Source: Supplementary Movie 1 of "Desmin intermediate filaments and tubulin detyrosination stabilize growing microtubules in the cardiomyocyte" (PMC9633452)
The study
The authors isolate ventricular cardiomyocytes from adult rats and test what the intermediate filament protein desmin and the tyrosination state of tubulin do to microtubule dynamics, using live imaging, biochemistry and genetic manipulation.

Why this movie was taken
It introduces the live assay under basal conditions; no desmin or tyrosination manipulation is indicated. The cell was infected with an adenovirus carrying EB3-GFP and imaged about 48 h later on an Airyscan confocal microscope. EB3-GFP (shown in blue, brightest in cyan) marks the plus-ends of growing microtubules; it also gives a fainter, non-specific label of the Z-disk regions, the regularly repeated transverse bands that mark sarcomere boundaries. Single panel, one frame per second; the clock runs from 00:00 to 02:55 (min:s). Scale bar 5 µm.

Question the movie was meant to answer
How do the growing ends of microtubules behave over time in a cardiomyocte, and where does their behaviour change relative to the Z-disks?

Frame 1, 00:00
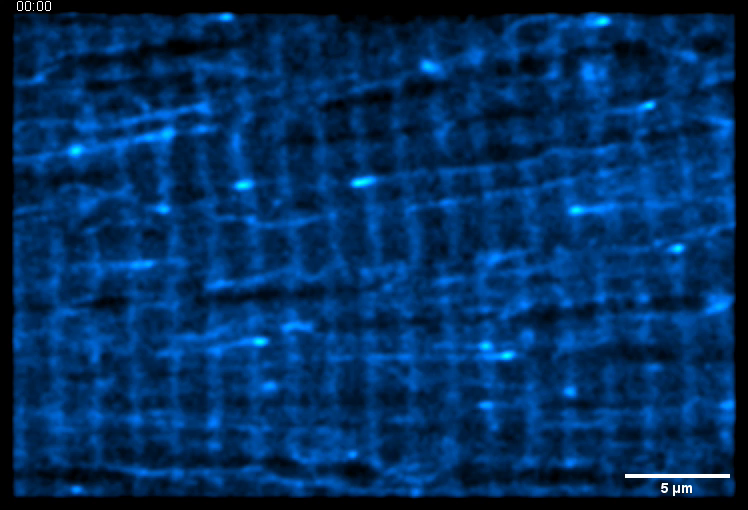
This is the interior of an adult rat ventricular cardiomyocyte, where microtubules grow through a lattice of contractile sarcomeres. EB3 binds the stabilising cap that tubulin forms at a growing plus-end and leaves as that cap matures, so a bright comet marks an end that is adding tubulin, and losing the comet means growth has paused or switched to shrinkage. EB3-GFP also faintly labels the Z-disk regions, which here recur about every 1.8-2 µm, a normal sarcomere length. In other work, desmin filaments link neighbouring myofibrils at the Z-disks, and microtubules associate with them there, which helps them carry load as the cell shortens. The assay asks whether growing ends pause, collapse or resume growth at particular places within the sarcomere.

At the start the network is already active: more than a dozen compact comets are scattered through the cell, so many microtubules are probably growing at once. Most lie along the long axis, on faint tracks that cross several Z-disks and are probably microtubule shafts or bundles weakly decorated by EB3. Comet tails trail in opposite directions on different tracks, suggesting mixed polarity. Elongated dark gaps between myofibrils are probably rows of mitochondria. Some comets sit near Z-disks, but one frame cannot distinguish pausing there from passing through.

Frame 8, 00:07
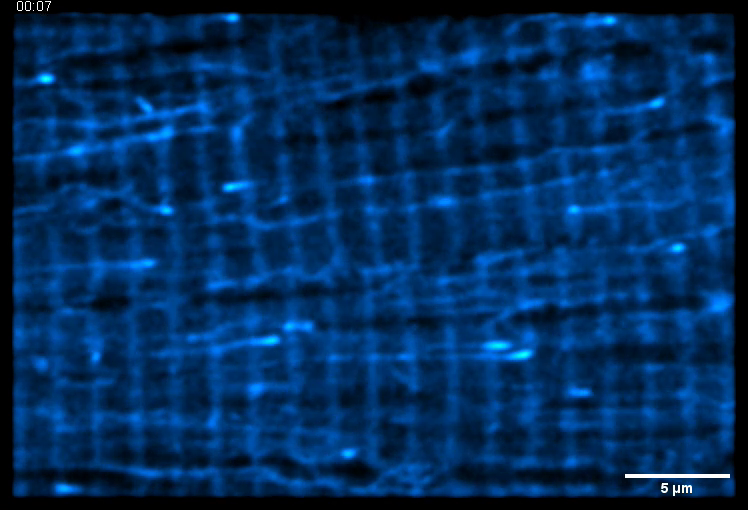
Individual plus-ends now show different fates in the same cytoplasm, so growth is probably being regulated locally, end by end. Two neighbouring microtubules low in the cell extend side by side, their comets gaining about 0.6-0.8 µm in 7 s (roughly 6 µm/min) and becoming longer and brighter, as expected when fresh tubulin enlarges the cap that EB3 binds. Another end grows slowly in the opposite direction, confirming mixed polarity along the long axis.

Other ends stop. The bright comet at the tip of a long central track straddles a Z-disk, hardly advances, then fades there, so that end has lost its cap and has either paused or begun to shrink; the shaft's weak label cannot tell which. A comet farther along the cell stays put near a Z-disk and dims but keeps some EB3, suggesting stalled or very slow growth. New comets appear elsewhere from about 00:04, from rescue, new nucleation or entry into the focal plane. These few cases only hint at a Z-disk effect.

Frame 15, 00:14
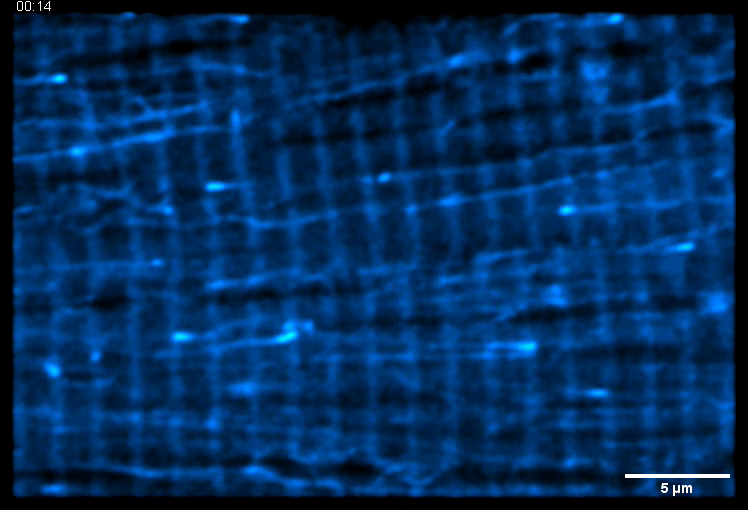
Growing ends now alternate between sustained growth and loss of the EB3 cap, and several of the losses fall at or near Z-disks. Of the paired microtubules low in the cell, the leading one stalls near a Z-disk and loses its comet after about 00:12, while its neighbour advances about 1.3 µm and reaches the same level with its cap retained. Other losses are clearly mid-sarcomere, including one in the upper right whose shaft persists, so growth can stop away from Z-disks and without obvious rapid shrinkage. Local resistance or stabilising contacts could explain the stalls, but the movie identifies neither.

Other ends keep growing at about 5-8 µm/min, in both directions. A comet also appears at about 00:12 on the long central track, but in mid-sarcomere, about 1.5 µm behind where the earlier one faded. Either that end shrank within about 5 s and was rescued, or a second microtubule in the bundle is growing; a faint shaft still lies ahead of the new comet, so the second reading is at least as likely. Another end grows along a Z-disk, showing that not all growth is longitudinal.

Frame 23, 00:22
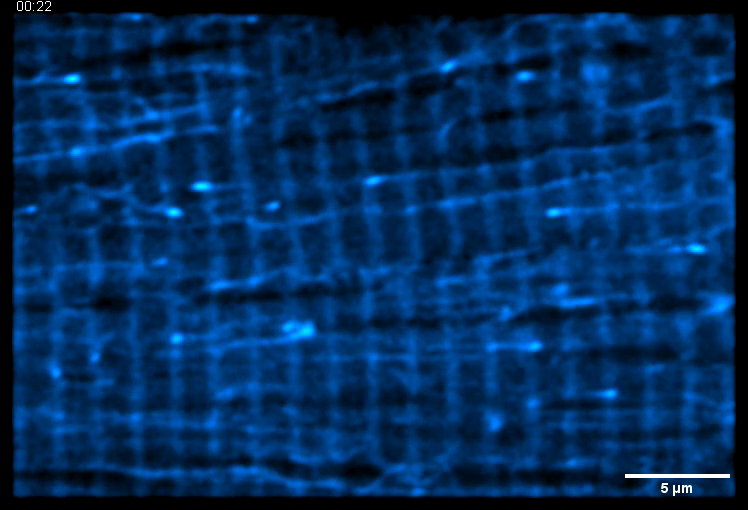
Growth pauses at Z-disks now look reversible in at least one case. Near the far end of the cell, a comet stays at a Z-disk and dims until about 00:17, then brightens and moves roughly 0.5 µm past it. This suggests that tubulin addition slowed, the EB3 cap shrank, and growth resumed without visible shortening. Other ends fare differently: the surviving member of the low pair barely advances and dims beside a Z-disk, and another low comet weakens near one yet keeps some EB3. A Z-disk may therefore slow an end without always ending its growth, though chance pauses remain possible in so few cases.

Elsewhere, several ends grow in both directions at about 4-5 µm/min. From about 00:17, a comet lengthens along the edge of a dark gap, so the space between myofibrils and probable mitochondria may guide growth. New comets from about 00:18-00:19 offset the losses, keeping the network active.

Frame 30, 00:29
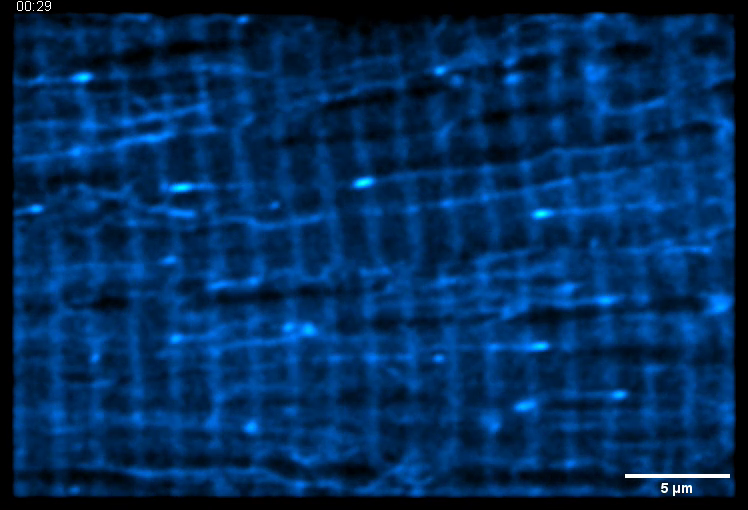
Plus-ends now leave Z-disks as well as stall there, strengthening the view that a Z-disk often slows growth without ending it. At the right lower side of the cell, a dim comet sitting on a Z-disk brightens and moves off by about 0.4 µm, so tubulin addition has probably sped up and the EB3-binding cap has enlarged. Its neighbour leaves the next Z-disk in the opposite direction at about 3 µm/min, while a third end above them, already just beyond a Z-disk, creeps on at only about 2 µm/min with its cap intact. The end growing along the dark gap advances about 0.5 µm, then slows as its long streak shrinks to a compact comet near a Z-disk.

Away from these sites, one end runs about 0.8 µm at roughly 7 µm/min. Loss is not confined to Z-disks: one small comet fades apparently mid-sarcomere, so spontaneous cap loss also occurs. New comets at about 00:28-00:29 maintain turnover.

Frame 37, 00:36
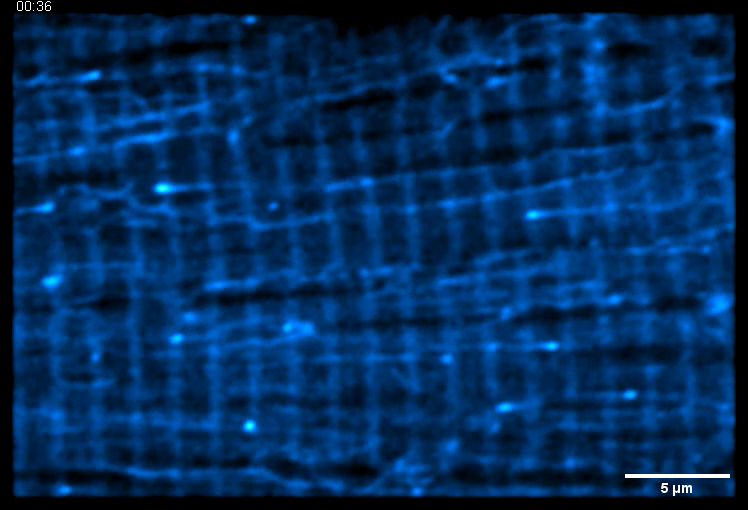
Growth and cap loss continue side by side, and the clearest losses again fall near Z-disks. The bright end on the central track dims between about 00:32 and 00:34, leaving a faint streak that reaches roughly the next Z-disk. The end has probably grown a little farther while its EB3 cap shrank, and the shaft shows no obvious rapid shortening. A smaller comet beside another Z-disk also fades by about 00:33.

Leaving a Z-disk can be followed by faster growth. The end that crept off at about 3 µm/min now runs at about 8 µm/min, and another leaves its Z-disk at a similar speed with a bright cap. Several others advance steadily at 4-5 µm/min. Two comets stay near Z-disks yet brighten slightly, so a stationary end can keep its cap, unless it is growing out of the imaging plane.

A new comet emerges near a Z-disk at about 00:33, consistent with rescue or nucleation there, although the cause is not visible.

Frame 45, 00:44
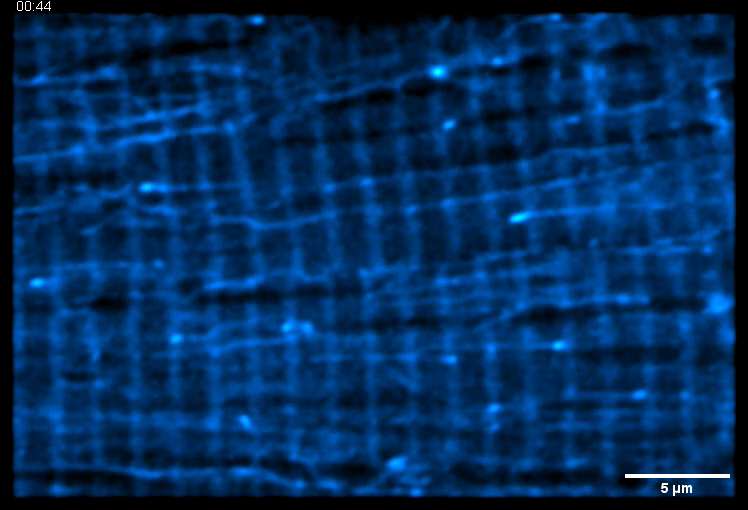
Many plus-ends now slow down and lose EB3 as they come up to Z-disks, so tubulin addition at those ends has probably slowed and their caps have shrunk. Low in the cell, two ends that had recently left Z-disks at about 8 µm/min now cover only about 0.5 µm in 8 s, and both dim on reaching the next Z-disk region. Another end stays on its Z-disk and weakens. A comet higher up fades but leaves a faint shaft extending onward, so cap loss again comes without obvious rapid shortening.

Growth continues elsewhere: two ends on the left each advance about 0.7 µm (roughly 5 µm/min). The bright end at centre right moves about 0.6 µm away from a Z-disk, mostly around 00:39-00:40, then slows in mid-sarcomere with a strong cap, so slowing is not confined to Z-disks. New comets, one brightening from about 00:39 on an existing bent track, suggest regrowth, although nucleation or focal entry would look similar.

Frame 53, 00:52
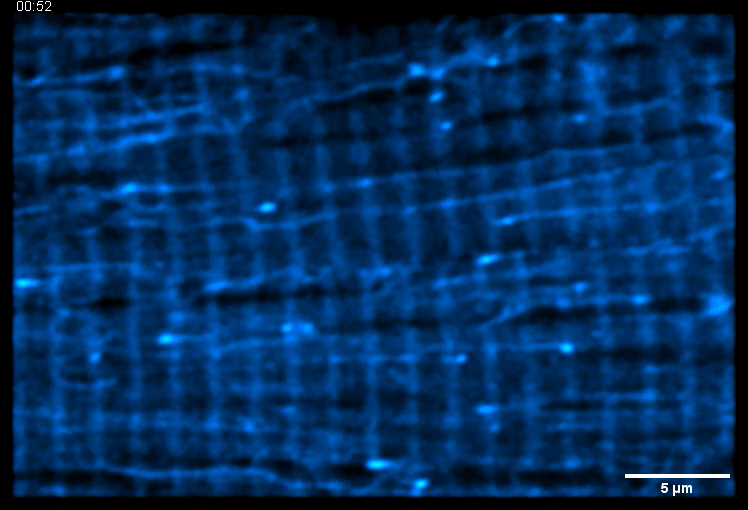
[clock 00:52] Two ends that sat dim on Z-disks have resumed growth, so a Z-disk stall can end in regrowth without visible shortening. One, left of centre, brightens and moves about 0.5 µm off its Z-disk. The other, low on the right, leaves by a similar distance, mostly late in the interval.

The centre-right end that slowed in mid-sarcomere kept its cap, creeping another 0.7 µm before dimming by 00:52 as its tip neared the next Z-disk. Its cap is probably shrinking there, while the shaft behind stays intact. Another low end loses its comet near a Z-disk at about 00:50-00:51.

At the top, the brightest comet resolves into two: one end grows away at about 6 µm/min while the other stays and fades. They probably overlapped earlier. Elsewhere, growth reaches 6-7 µm/min, and one end on the left dims, then partly brightens, as it passes a Z-disk. New comets from about 00:47, including one near a Z-disk below the dimming end, fit rescue, nucleation or focal entry.

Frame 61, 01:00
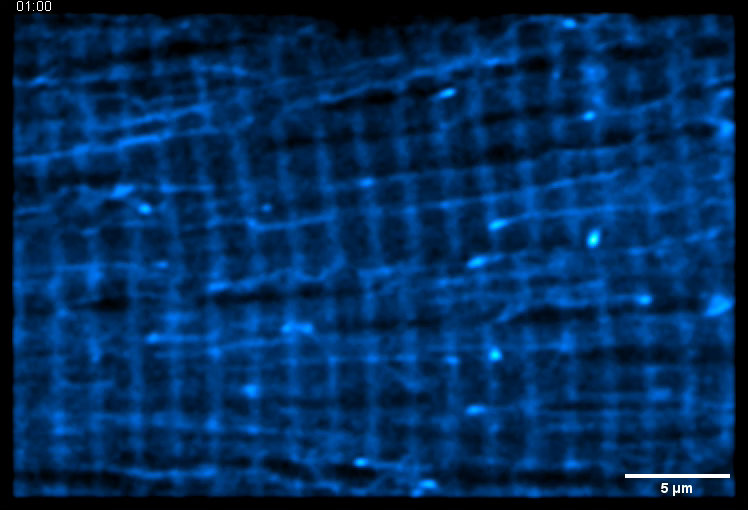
Growth now restarts and ends at separate sites, often but not only at Z-disks. Three comets appear: one near a Z-disk on the right brightens from about 00:55, elongated across the cell axis and creeping slowly that way, and two on Z-disks lower down appear by about 00:59. A fourth appears left of centre from about 00:57, between Z-disks. Rescue, nucleation or growth into the focal plane could each explain them. Two other ends, low on the right and above centre, lose their caps at or near Z-disks.

The centre-right end that dimmed beside a Z-disk regains a bright cap by about 00:55, yet advances only about 0.3 µm before dimming again. Tubulin addition probably picked up briefly without carrying the end past that site. Cap loss is not exclusive to Z-disks: left of centre, an end that had rebuilt its cap in mid-sarcomere fades from about 00:55, then forms a compact cap again by about 01:00, some 0.3 µm behind. That step back fits slight shortening followed by rescue.

Elsewhere, ends in both directions advance at about 3-5 µm/min. One at the bottom reaches about 6-7 µm/min and crosses a Z-disk, weaker but with its cap retained, so a Z-disk does not always stop growth.

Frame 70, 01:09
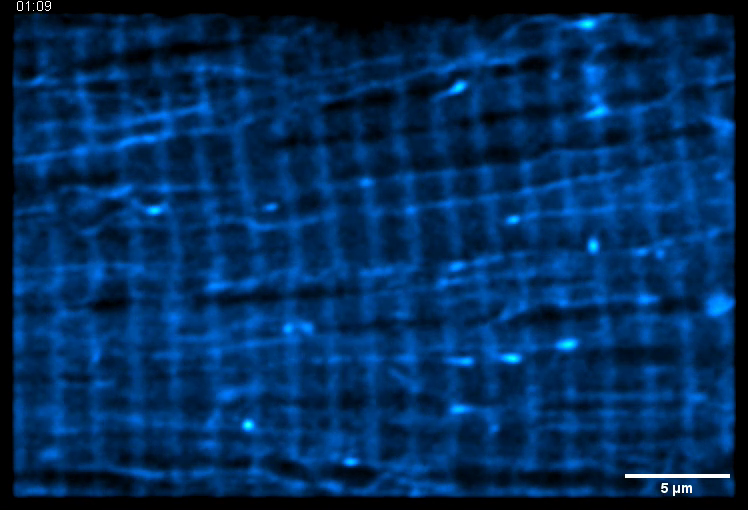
One microtubule now shows the full cycle of cap loss, shrinkage and rescue. Just right of centre, an end near a Z-disk loses its EB3 cap by about 01:03, and its faint shaft then shortens by roughly 0.7 µm. By 01:08 a compact comet appears on the shortened tip, apparently mid-sarcomere. So cap loss at a Z-disk is not always a stable pause, and rescue need not occur there. Tubulin probably re-formed a cap on the surviving shaft.

Below it, regrowth is favoured near Z-disks. Two dim or newly appeared ends brighten and move about 0.4-0.8 µm away, the faster at about 5 µm/min. A third comet emerges near another Z-disk by 01:02, then brightens and lengthens while advancing slowly. Two opposing ends grow 0.8-1 µm, and one dims as it reaches the next Z-disk.

The comet oriented across the cell axis creeps about 0.3 µm, supporting slow transverse growth. Other caps disappear, including one near a Z-disk on the right.

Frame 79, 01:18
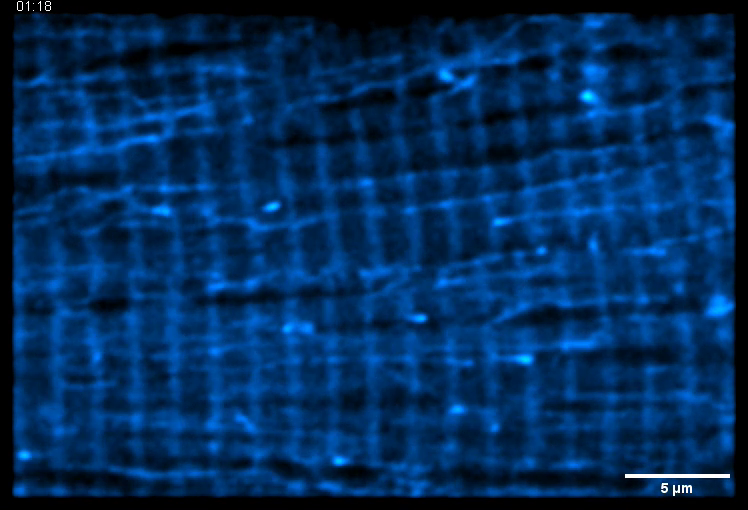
Caps shrink and then recover this time, both at Z-disks and away from them. Low in the cell, an end near a Z-disk dims around 01:14-01:16, then regains a compact comet at almost the same place by 01:18. Its lattice has probably paused without shortening much, although a second microtubule could look the same. Left of centre, the mid-sarcomere end again loses its comet by 01:12 and re-forms it from about 01:13, roughly 0.3 µm behind and close to where its cap was rebuilt at 01:00, so restart does not require a Z-disk and may favour one point on the microtubule.

Several growing ends weaken. To the left of that end, a neighbour grows about 0.6 µm up to a Z-disk and dims there by 01:18. The end right of centre covers about 0.6 µm at roughly 4 µm/min, then dims as it nears a Z-disk. The transverse end stays put and loses most of its EB3. Of the three low neighbours, the trailing end fades, the middle one advances about 0.7 µm with its cap intact, and the leading one stretches into a faint streak.

Replacements include a comet appearing near a Z-disk by 01:14 and another, upper right, that brightens while moving obliquely along a Z-disk. At the top, a second end diverges from a fading comet, probably a crossing microtubule rather than a branch.

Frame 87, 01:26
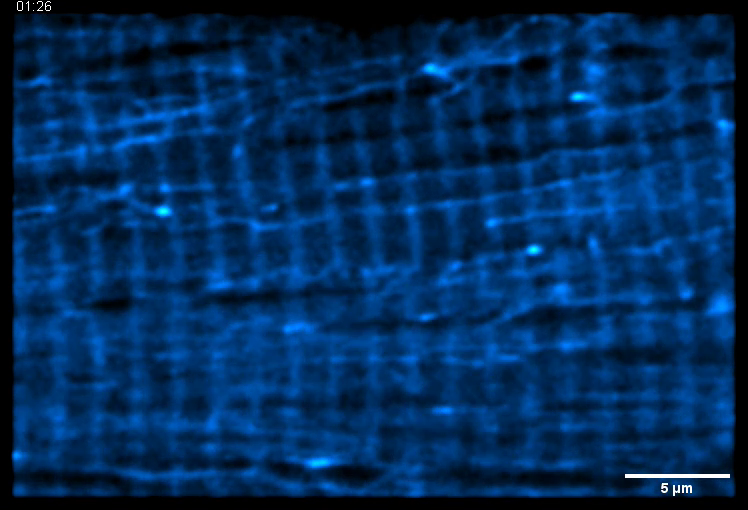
Plus-ends diverge again at Z-disks: two lose their caps there and restart farther back, while others keep growing. Low on the right, an end with a bright cap beside a Z-disk loses its EB3 between about 01:19 and 01:22. Its faint shaft then seems to shorten by roughly 0.5 µm, probably a second case of cap loss followed by shrinkage.

Left of centre, the end that had dimmed at its Z-disk loses its cap by about 01:20, leaving a faint streak. A compact cap re-forms from about 01:22, some 0.4 µm behind, and turns bright by 01:25 as it grows back toward the same Z-disk, fitting shrinkage and rescue more than a pause. Right of centre, the end that dimmed near a Z-disk creeps away only after about 01:24. A nearby end brightens by 01:21, although it advances at just 3 µm/min, so cap brightness does not track speed alone.

The bottom end runs about 1 µm along a dark gap with an enlarging cap, at roughly 7 µm/min. Cap loss is still not exclusive to Z-disks: the end that recently restarted mid-sarcomere fades again by 01:21.

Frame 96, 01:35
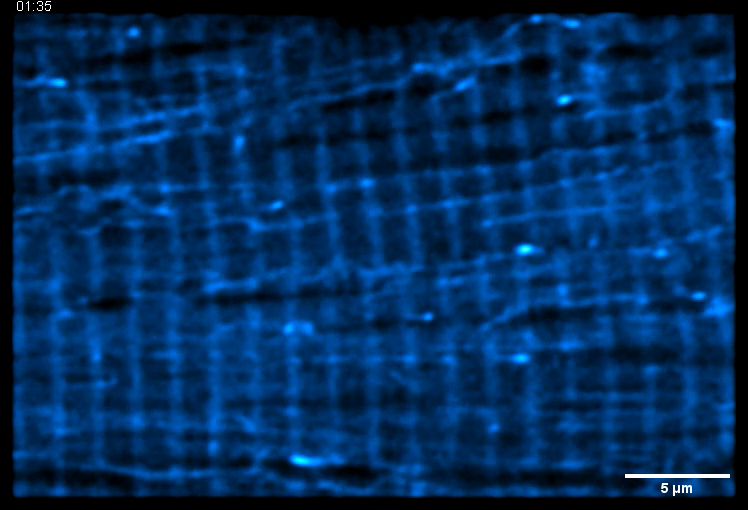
Strong EB3 caps now form at several ends that hardly move, so cap recovery and sustained growth are separable. Low on the right, a faint streak gains a bright cap by 01:28, creeps about 0.25 µm, then stays beside a Z-disk with its cap largely intact. The recently revived end left of centre fares worse: it creeps about 0.3 µm, reaches the same Z-disk where it lost its cap before, and dims again from about 01:33, so that recovery was brief.

Stalls also resolve. Right of centre, the bright end is stationary until about 01:30, then advances roughly 0.4 µm in 4 s as its cap enlarges. In the upper right, an end dims while still growing slowly, then brightens again near a Z-disk by 01:35, so its cap probably thinned and was rebuilt there.

Steadier growth continues at about 4-7 µm/min in both directions, including along the bottom gap. New comets, one near a Z-disk on the right from 01:32, replace others that fade.

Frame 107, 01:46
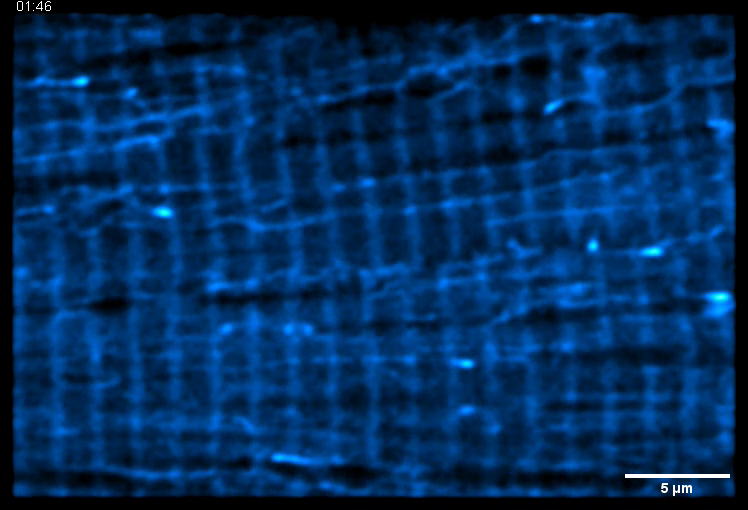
Growth restarts at or near Z-disks while another end loses its cap there, so the same site can hold either fate. Low right of centre, a weak EB3 spot on a Z-disk becomes a bright comet by 01:37, hardly moves until about 01:41, then grows about 0.5 µm away. The cap therefore rebuilt several seconds before fast extension, fitting rescue of a paused end, although nucleation there would look similar. Left of centre, the end that had twice failed at one Z-disk loses its EB3 by about 01:37, then forms a bright cap again by 01:41, about 0.5 µm behind and at nearly the same point as its previous restart. It regrows toward that Z-disk, probably after a second rescue.

The bright end right of centre does the reverse: it creeps about 0.4 µm around a Z-disk and loses most of its EB3 by 01:44. To its right, a small comet brightens steadily without advancing, perhaps because it grows out of the imaging plane. Beyond that, one comet fades as a new one appears behind it and grows at about 4 µm/min.

Steady growth of 4-6 µm/min continues elsewhere, including an end moving obliquely off its Z-disk in the upper right.

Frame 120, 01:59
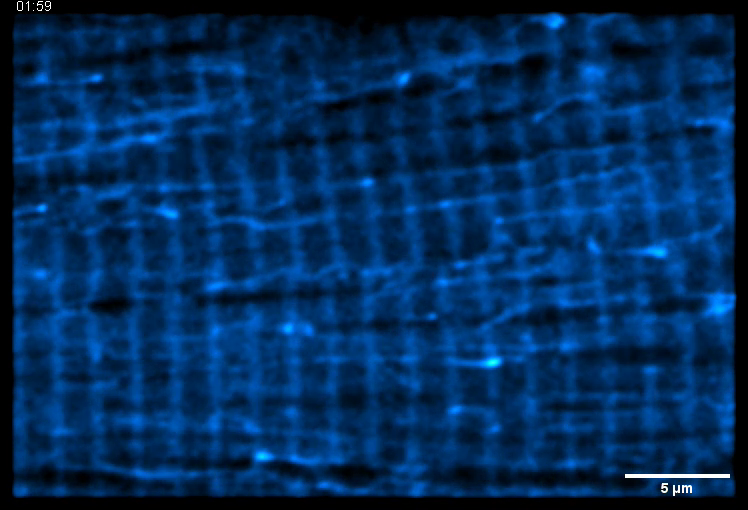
Plus-ends now mostly slow down or lose EB3, while one low end shows what uninterrupted growth looks like. That end, just right of centre, extends about 1.3 µm to the next Z-disk region at a nearly steady 6 µm/min and still has a strong cap there, so a full cap can reach a Z-disk intact.

Left of centre, the twice-revived end grows about 0.4 µm onto the same Z-disk and dims there by 01:59, its third arrival at that site without getting clear of it. On the right, an end advances about 0.6 µm until 01:52 and thins to a faint streak. A compact signal then re-forms roughly 0.4 µm further back, which suggests brief shortening and rescue, although a second microtubule could look similar. The oblique upper-right end slows and fades apparently mid-sarcomere, another loss away from Z-disks.

The bottom end dims by 01:50, creeps onward, and rebuilds a compact cap near a Z-disk by 01:59. Above centre, a new comet emerges near a Z-disk by 01:52 and moves slowly, fitting rescue, nucleation or focal entry.

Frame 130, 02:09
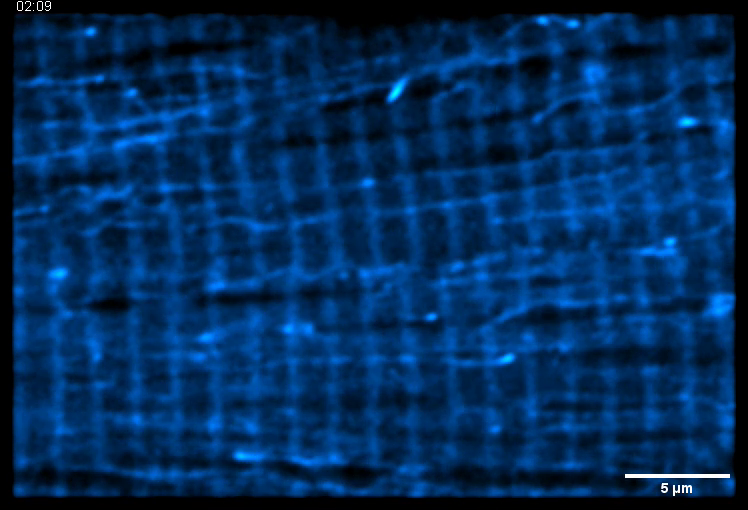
Several ends rebuild their caps and growth picks up again, partly reversing the earlier slowdown. The low end just right of centre crosses its Z-disk with a strong cap, then dims and almost halts a few tenths of a micrometre beyond it at about 02:02-02:06, and resumes afterwards. Its full cap therefore bought passage across the Z-disk but not uninterrupted growth. The bottom end likewise creeps off its Z-disk, then speeds up, covering about 1 µm overall.

Above centre, the recently appeared comet brightens strongly and lengthens from about 02:02, growing about 1 µm obliquely (roughly 6 µm/min) close to a Z-disk. In the upper right, another end forms a compact cap while growing at about 4 µm/min. On the far left, an end brightens as it reaches a Z-disk, so dimming on arrival is not universal.

Left of centre, one new comet emerges at a Z-disk by 02:01 and moves off slowly. A second appears mid-sarcomere shortly afterwards and grows the opposite way, so starts need not occur at Z-disks, although either could be rescue, nucleation or focal entry. Nearby, the end that had failed repeatedly at one Z-disk loses its cap there again; its fading signal retreats about 0.5 µm by 02:05 and this time no cap re-forms.

